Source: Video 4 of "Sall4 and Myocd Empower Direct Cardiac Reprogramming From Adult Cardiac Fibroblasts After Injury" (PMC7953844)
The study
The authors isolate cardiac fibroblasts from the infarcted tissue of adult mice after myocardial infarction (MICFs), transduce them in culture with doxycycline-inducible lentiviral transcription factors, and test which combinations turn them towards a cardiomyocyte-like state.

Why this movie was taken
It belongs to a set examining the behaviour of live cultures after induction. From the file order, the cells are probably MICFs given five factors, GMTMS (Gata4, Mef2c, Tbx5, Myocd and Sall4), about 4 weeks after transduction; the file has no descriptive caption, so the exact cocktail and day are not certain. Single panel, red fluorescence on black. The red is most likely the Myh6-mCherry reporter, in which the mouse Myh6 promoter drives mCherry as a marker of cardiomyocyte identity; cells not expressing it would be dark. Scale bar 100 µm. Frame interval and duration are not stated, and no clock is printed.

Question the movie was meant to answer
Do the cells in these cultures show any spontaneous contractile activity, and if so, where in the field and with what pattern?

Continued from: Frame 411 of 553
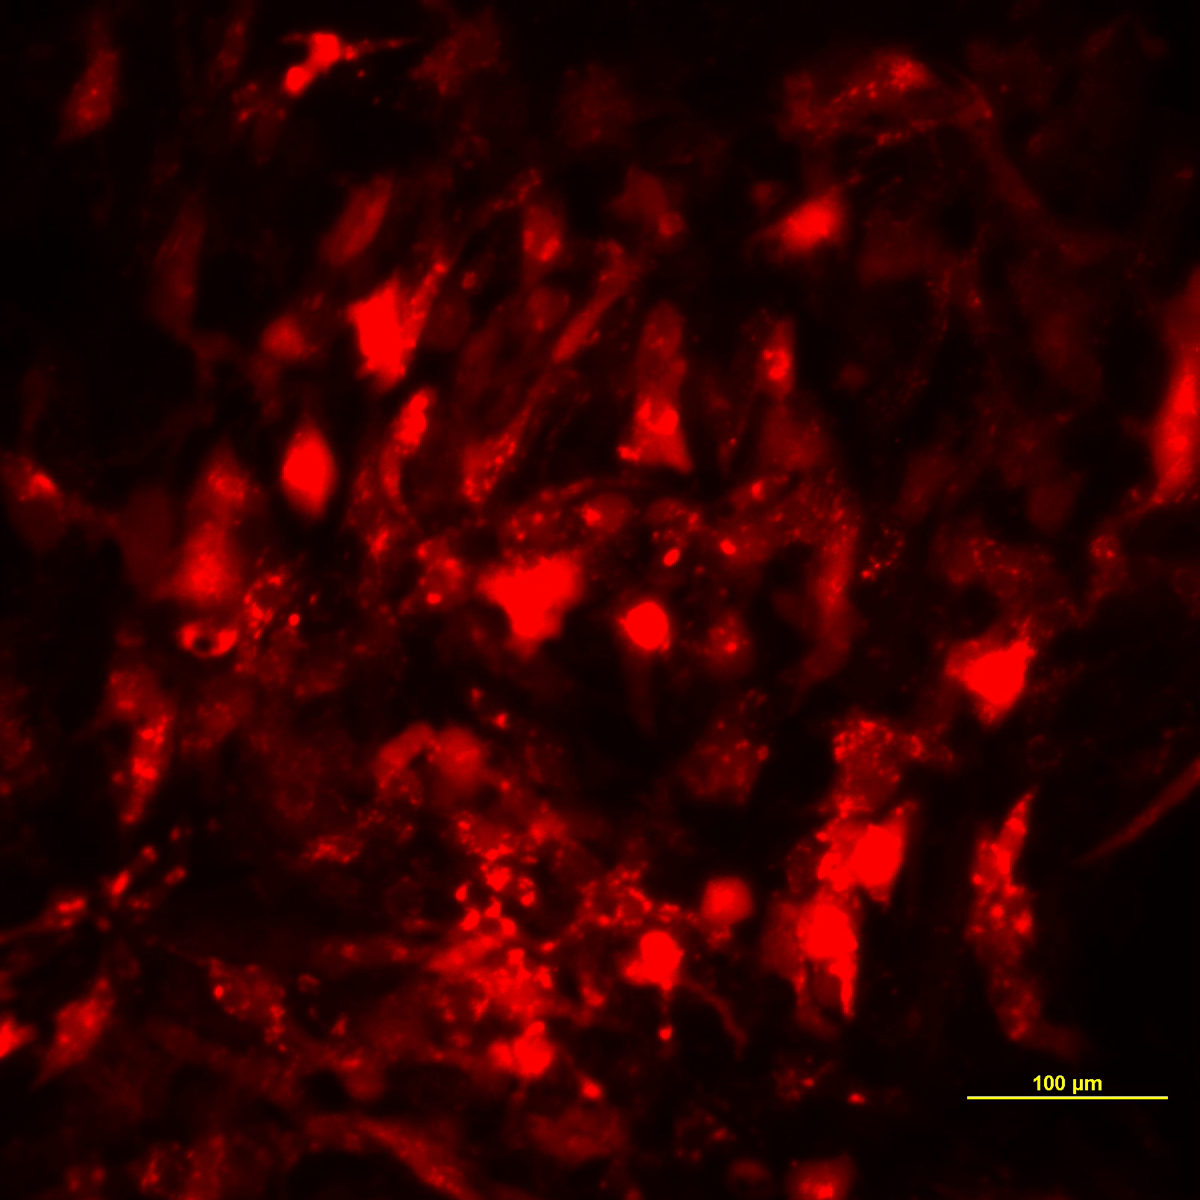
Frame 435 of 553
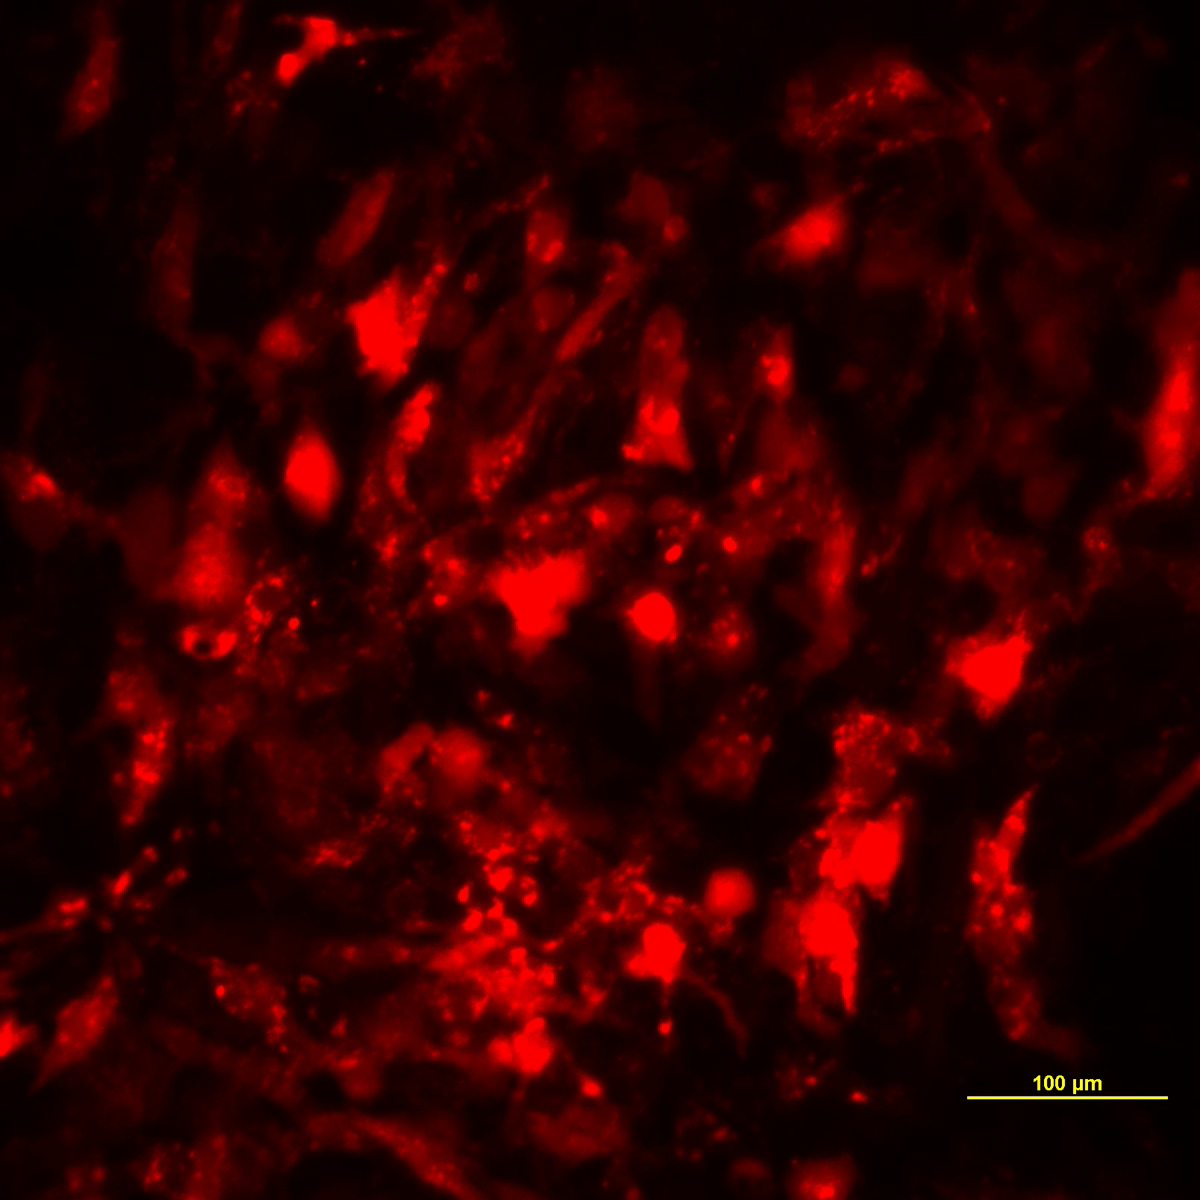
The seventh contraction moves through the upper layer to the upper right. By frame 417 the upper-left and upper-middle tissue is shortened by about 3-4% and pulls the upper-right bright cell about 4 µm inward and 4 µm up. This is an active pull in the direction of the shortening tissue, not recoil. One image then repeats until frame 433, so the apparent hold tells nothing about how long the cells stay contracted.

By frame 434 the focus is at the upper right (about 7%) and centre (about 4%). The upper-right cell swings about 5 µm outward and 7 µm down, the round central cell ends about 3 µm right and 4 µm up, the right-edge cell comes in about 3 µm, and the lower-middle cells rise about 2-4 µm. The opposed movement is again the middle of the beat, after a start in the upper left.

Lower-left cells move about 1 µm at most, as at this stage of earlier beats. Repetition of the same route favours activation handed from cell to cell over independent twitches, but electrical coupling and stretch cannot be separated with this reporter.

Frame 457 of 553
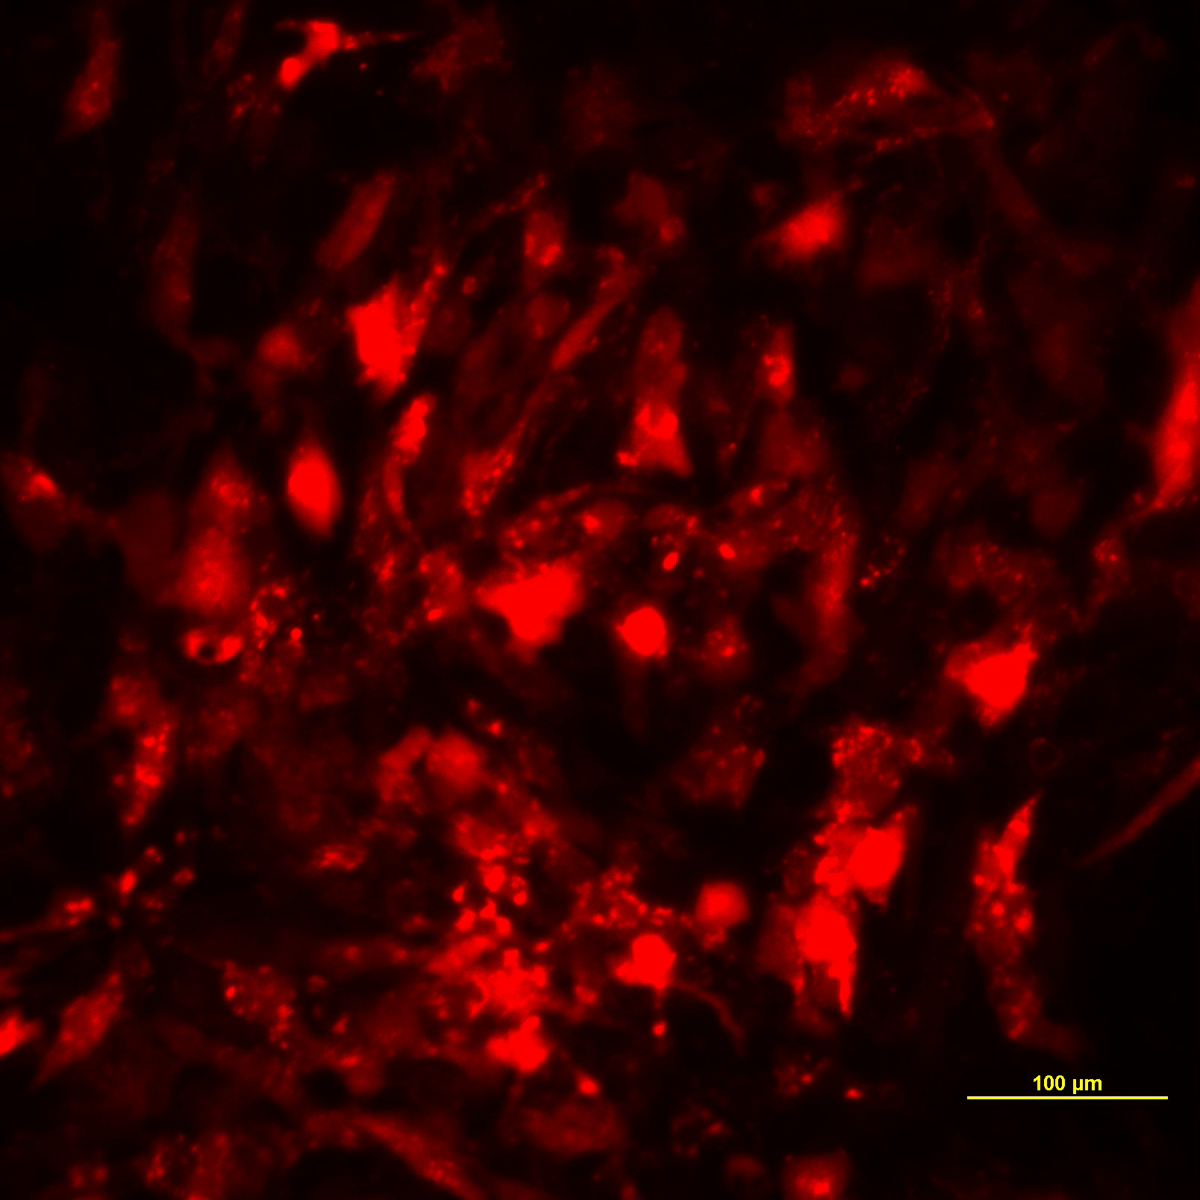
The seventh contraction passes from the right side into the lower and left tissue. By frame 443 shortening is strongest in the lower right (about 5%), with the centre at about 3%: the lower-middle cells move about 3 µm right, the right-edge cell drops about 8 µm, and the round central cell falls about 4 µm. By frame 453 the focus lies left of the lower-middle cells (about 7%) and below the large central bright cell (about 3-4%). The lower-middle cells swing about 7-8 µm left and 4 µm down, the round cell moves about 4 µm left and down, and the left oval cell drops about 5 µm. Lower-left cells are drawn about 2 µm toward the focus, opposite to the lower-middle cells.

Cells on both sides approach this place, so tissue there is shortening and not merely being let go from above. That makes a contractile group in the lower layer likely, reached late in each beat. The reporter cannot show which of its cells shorten.

The upper-right bright cell has started back by about 1-2 µm and the right-edge cell moves outward, as myosin in the upper layer releases.

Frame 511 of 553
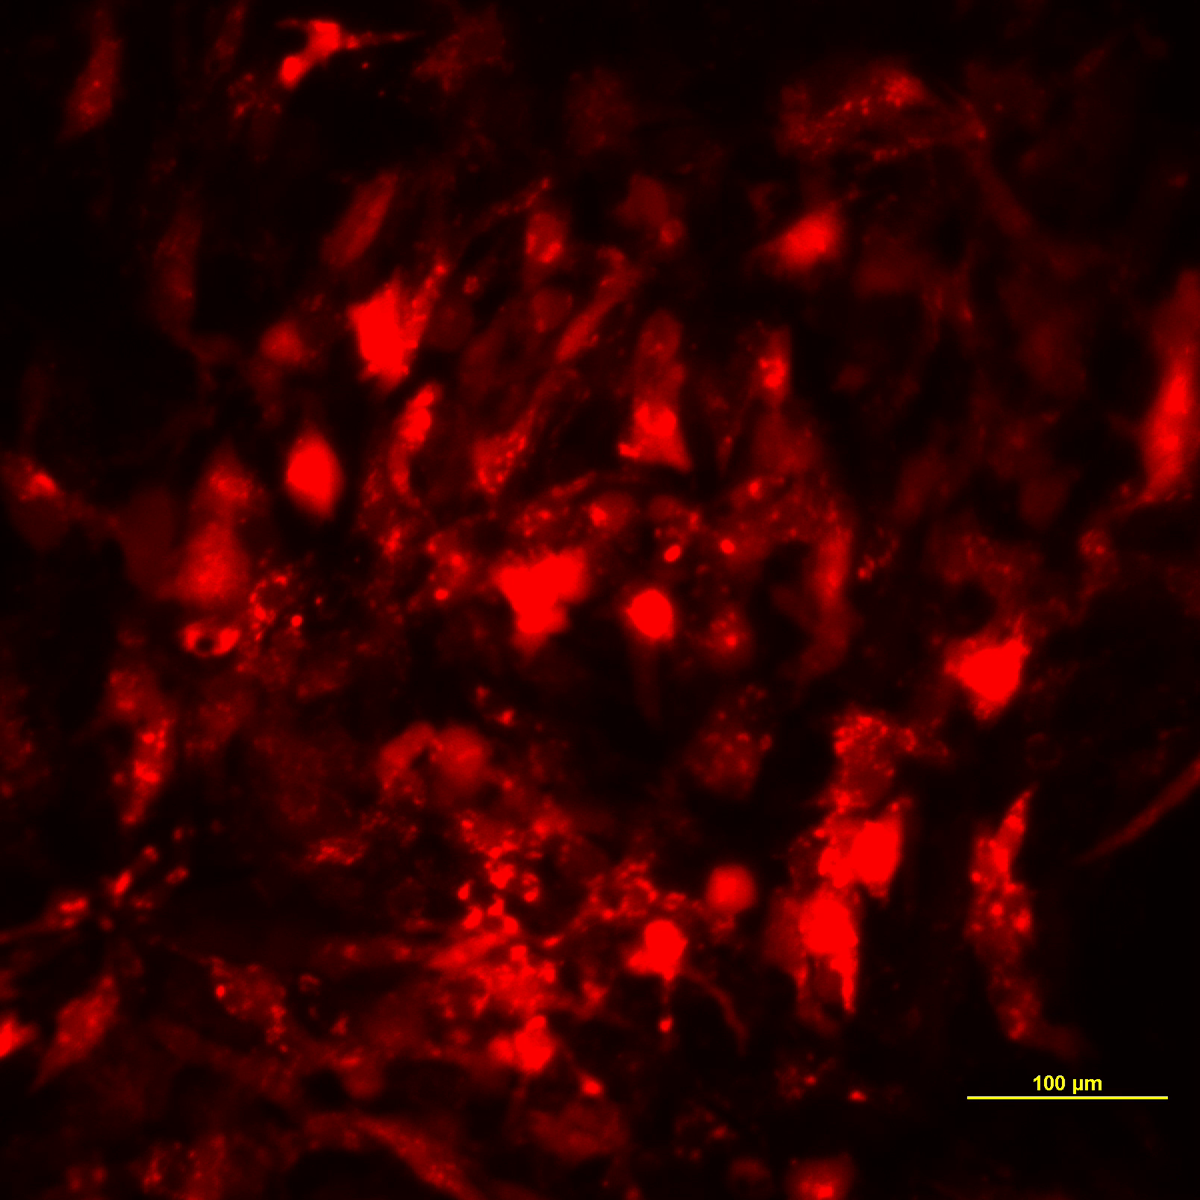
The layer finishes its seventh contraction, rests, and starts an eighth in the upper left. Around frame 462 a shortening of about 4% lingers below and left of the large central bright cell. From frame 471 to 489 every tracked cell lies within about 1 µm of rest. The left oval cell's return to rest by frame 471 fits elastic recoil of cells and matrix after myosin has released.

By frame 490 the upper-left tissue shortens by about 6% and the oval cell begins to rise above rest. By frame 499 the upper left, upper middle and upper right all shorten by about 5%: the oval cell lies 6 µm above rest, the upper-right bright cell has been drawn about 5 µm inward, and the round central cell has risen about 3 µm. By frame 508 the focus is at the upper right and centre (about 7-8%), and the upper-right cell drops about 9 µm while the right-edge cell comes in about 4 µm. The contraction thus opened well before that drop.

This beat begins about 80 frames after the seventh, following a clear rest, whereas the seventh began almost without one. A source that restarts after a variable delay fits this, though calcium and voltage are unmeasured. Lower-left cells hardly move during the upper stages.

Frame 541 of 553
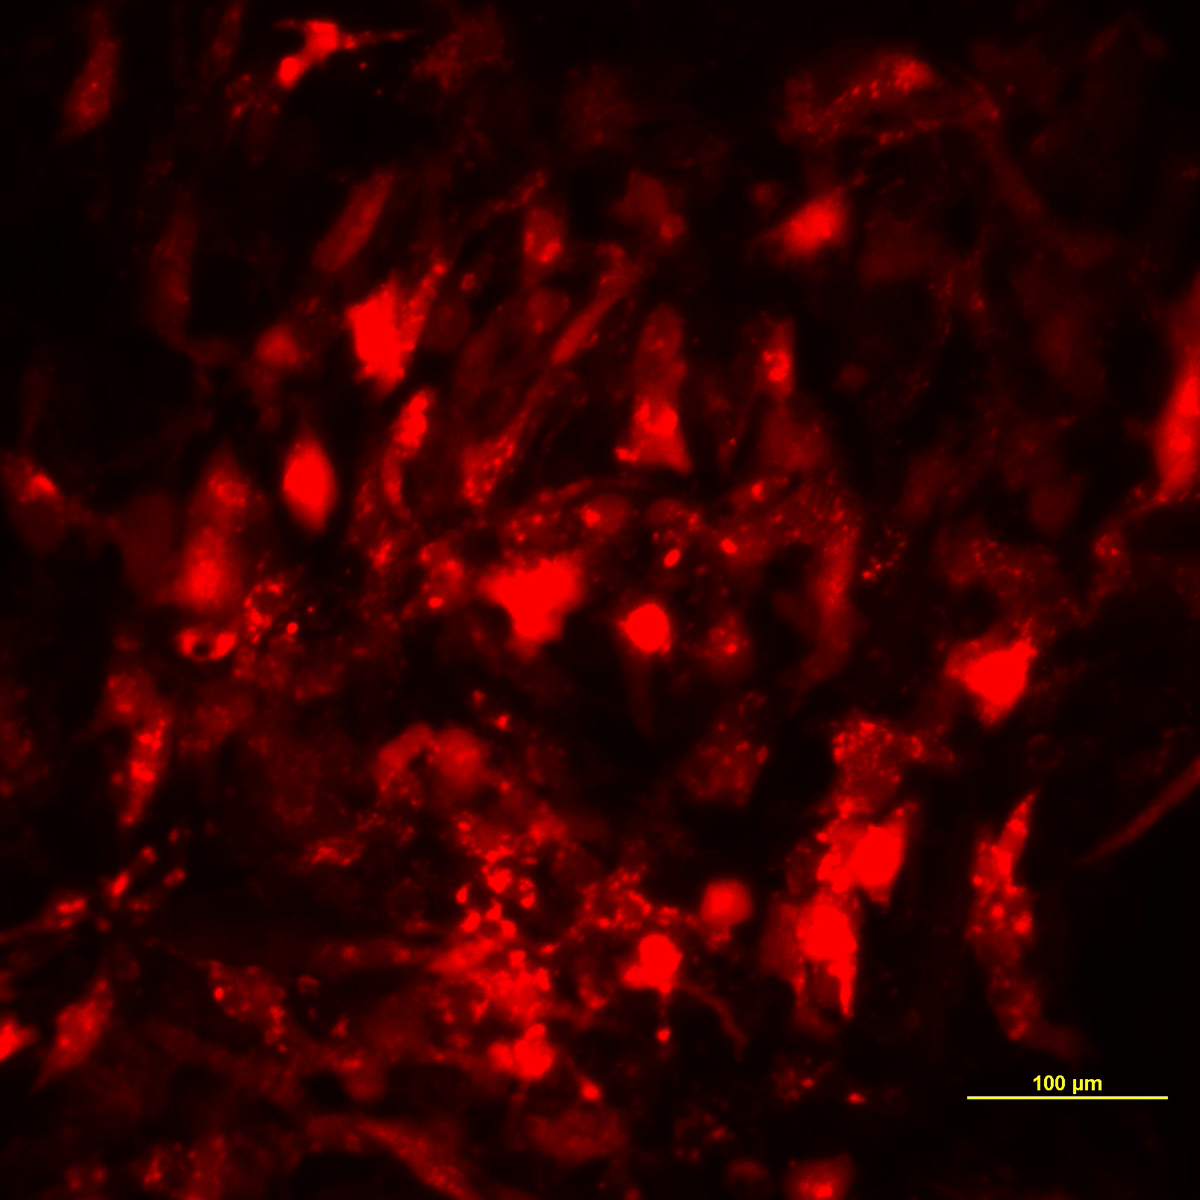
The eighth contraction reaches the lower and left tissue and then fades. By frame 517 the upper right and centre let go, while the tissue left of the lower-middle cells shortens by about 4% and the lower right by about 2%. The round central cell drops about 8 µm, the lower-middle cells about 4-7 µm, and the right-edge cell moves about 3 µm out and 5 µm down. By frame 527 the focus is below and left of the large central bright cell (about 5%): lower-middle cells and the large bright cell swing about 3-5 µm left, the round cell about 4 µm left, and the left oval cell drops about 5 µm. By frame 536 most cells are within 2-3 µm of rest.

The order is the one seen in earlier beats, although the separate lower-right stage is weaker here, perhaps because no image fell at its peak. The leftward swing carries cells beyond rest toward shortening tissue, so a late contractile group on the lower and left side remains the better explanation than uneven release from above.

The upper-right bright cell climbs about 7 µm over three images and right-edge cells move outward, consistent with recoil of stretched matrix once myosin there has released.

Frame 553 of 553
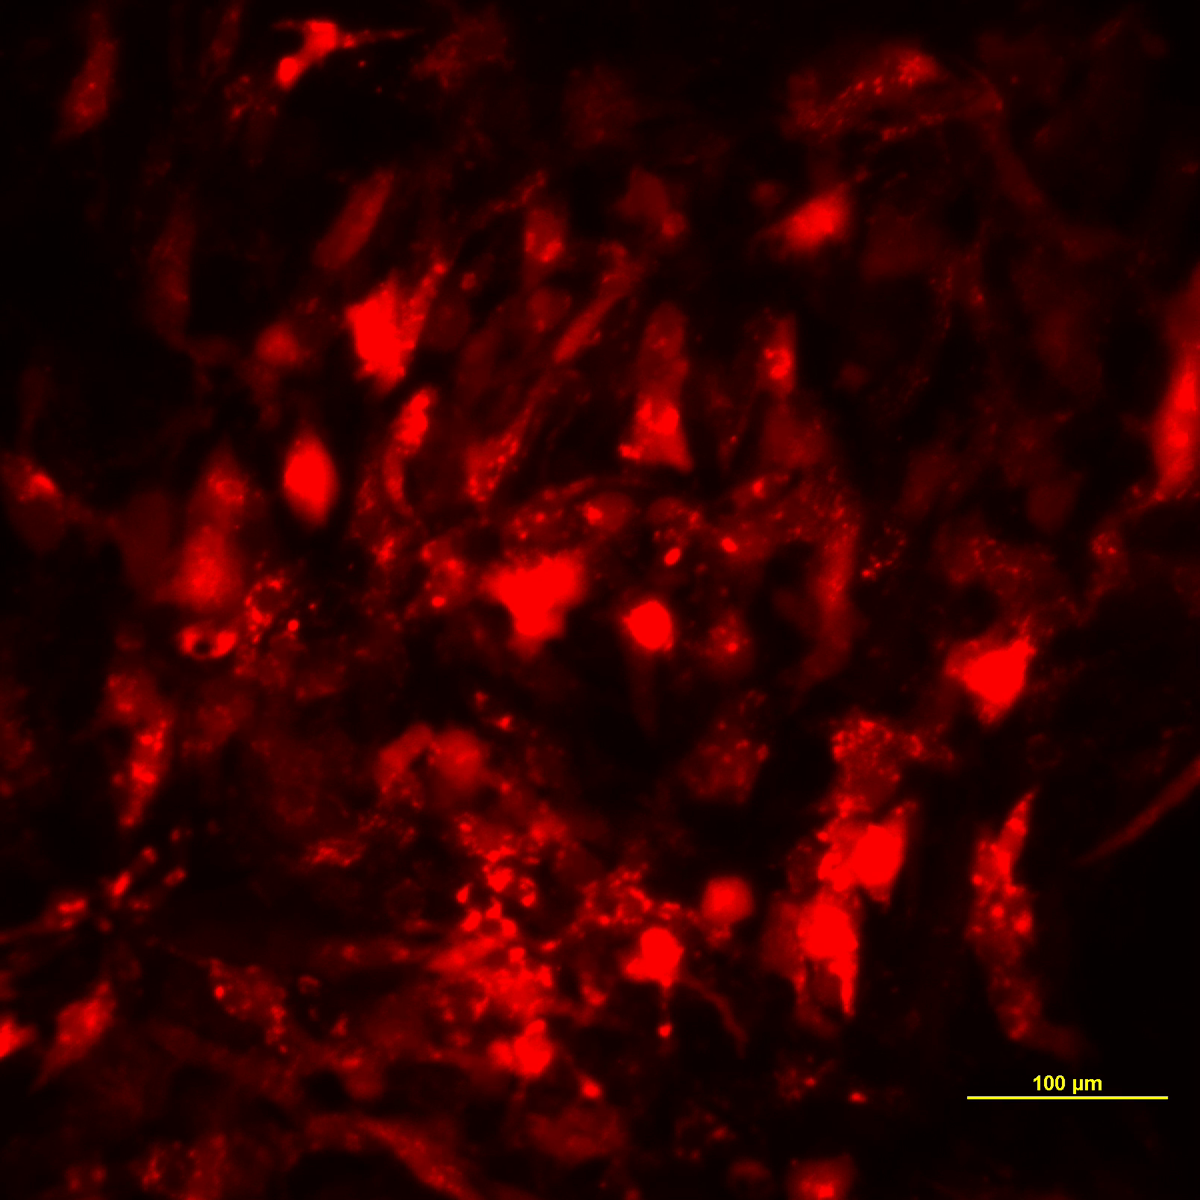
The layer returns fully to rest, and the movie ends before any ninth pull. Only the last frame brings a new image in this interval, and in it every tracked cell lies within about 1 µm of its position at the start. The lower-middle cells rise about 2-3 µm, the left oval cell and upper-right bright cell about 2 µm, and lower-left cells go back 1-2 µm after being drawn in by the beat, so no drift is needed to explain them. Contraction here is reversible and leaves no lasting change in the layer's shape.

Across the movie these cells contract spontaneously eight times, about every 68 frames on average. Each beat starts in the upper-left tissue, passes through the upper middle to the upper right, then to the lower right, and ends left of the lower-middle cells and below the large bright cell. Local shortening reaches about 4-8%. Some cells have therefore probably gained cardiomyocyte-like contractility and activate one another in order, electrically or through stretch. Myh6-mCherry alone cannot identify which cells shorten or how the signal passes; simultaneous calcium or voltage imaging could.

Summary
The culture behaves as a connected layer in which a wave of contraction repeatedly travels from one group of cells to the next. Probable Myh6-mCherry reports activity of a cardiac promoter, unevenly from cell to cell. Myosin shortening, probably triggered by calcium, most likely drives each pull, and adhesions and matrix carry force to neighbours. Eight beats occur. Each opens in the upper-left tissue (near frames 11, 75-92, 167, 222, 287, 343, 407 and 490), crosses the upper middle, reaches the upper right about 15-25 frames later, then the lower right, and ends left of the lower-middle cells and below the large central bright cell. Local shortening is about 4-8% at each stage. The whole passage takes roughly 45-55 frames.

Each upper-right drop is the middle of a beat; the pull of that cell inward just before it and the upward jump of the left oval cell are its opening. The down-and-left swing of central and lower cells is late shortening of the lower tissue. Between most beats, cells return to within about 1-3 µm of rest, and by frame 553 to within about 1 µm of where they began, so the motion is reversible and not crawling or drift.

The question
Yes, the culture shows spontaneous, recurrent contractile activity, since no stimulation is described. It involves most of the layer in a fixed order; the far lower left is only tugged by 2-3 µm. The mean spacing is about 68 frames, with openings about 55-90 frames apart, so the pattern is moderately regular. The best evidence is in frames 11-57, 287-333, 343-407 and 490-536. A phase-contrast recording of what appears to be the same field also shows contraction opening in the upper left and passing to the upper right. The image refreshes only about every nine frames and the frame interval is unknown, so no beat rate or speed follows, and sampling of faster beats could distort the apparent sequence. The reporter cannot identify the shortening cells, show electrical coupling, or exclude surviving cardiomyocytes as the source.

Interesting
First, the order of shortening circles the field. The upper left sometimes contracts one image after the lower and left tissue fades (frames 333-343 and 398-407), but at other times only after several images of rest. This could be re-entry, known in slowly conducting HL1-6 cell layers (PMC6004038), or a spontaneous source at the upper-left margin. I am confident of the order and unsure of the mechanism. Voltage or calcium imaging at 50-100 frames per second over a wider field would test it.

Second, a hand-over taking most of the cycle suggests slow coupling. In small cardiomyocyte networks, adding fibroblasts slows propagation (PMC3123623), and partly reprogrammed cells between contractile ones could act likewise. Stretch relayed from cell to cell is an alternative. My confidence is low to moderate. A gap-junction blocker and, separately, a blocker of stretch-activated channels could separate these.

Third, the brightest cells may be passengers. Local shortening shows no clear relation to reporter brightness, the opening region is mostly dim, and the round central cell moves up to about 10 µm while its outlined area changes little. Promoter activity may therefore be a poor guide to contractility. My confidence is moderate for that round cell and low for the others. Calcium imaging followed by α-actinin and connexin 43 staining of the same cells, with fibroblast lineage tracing, would test it.

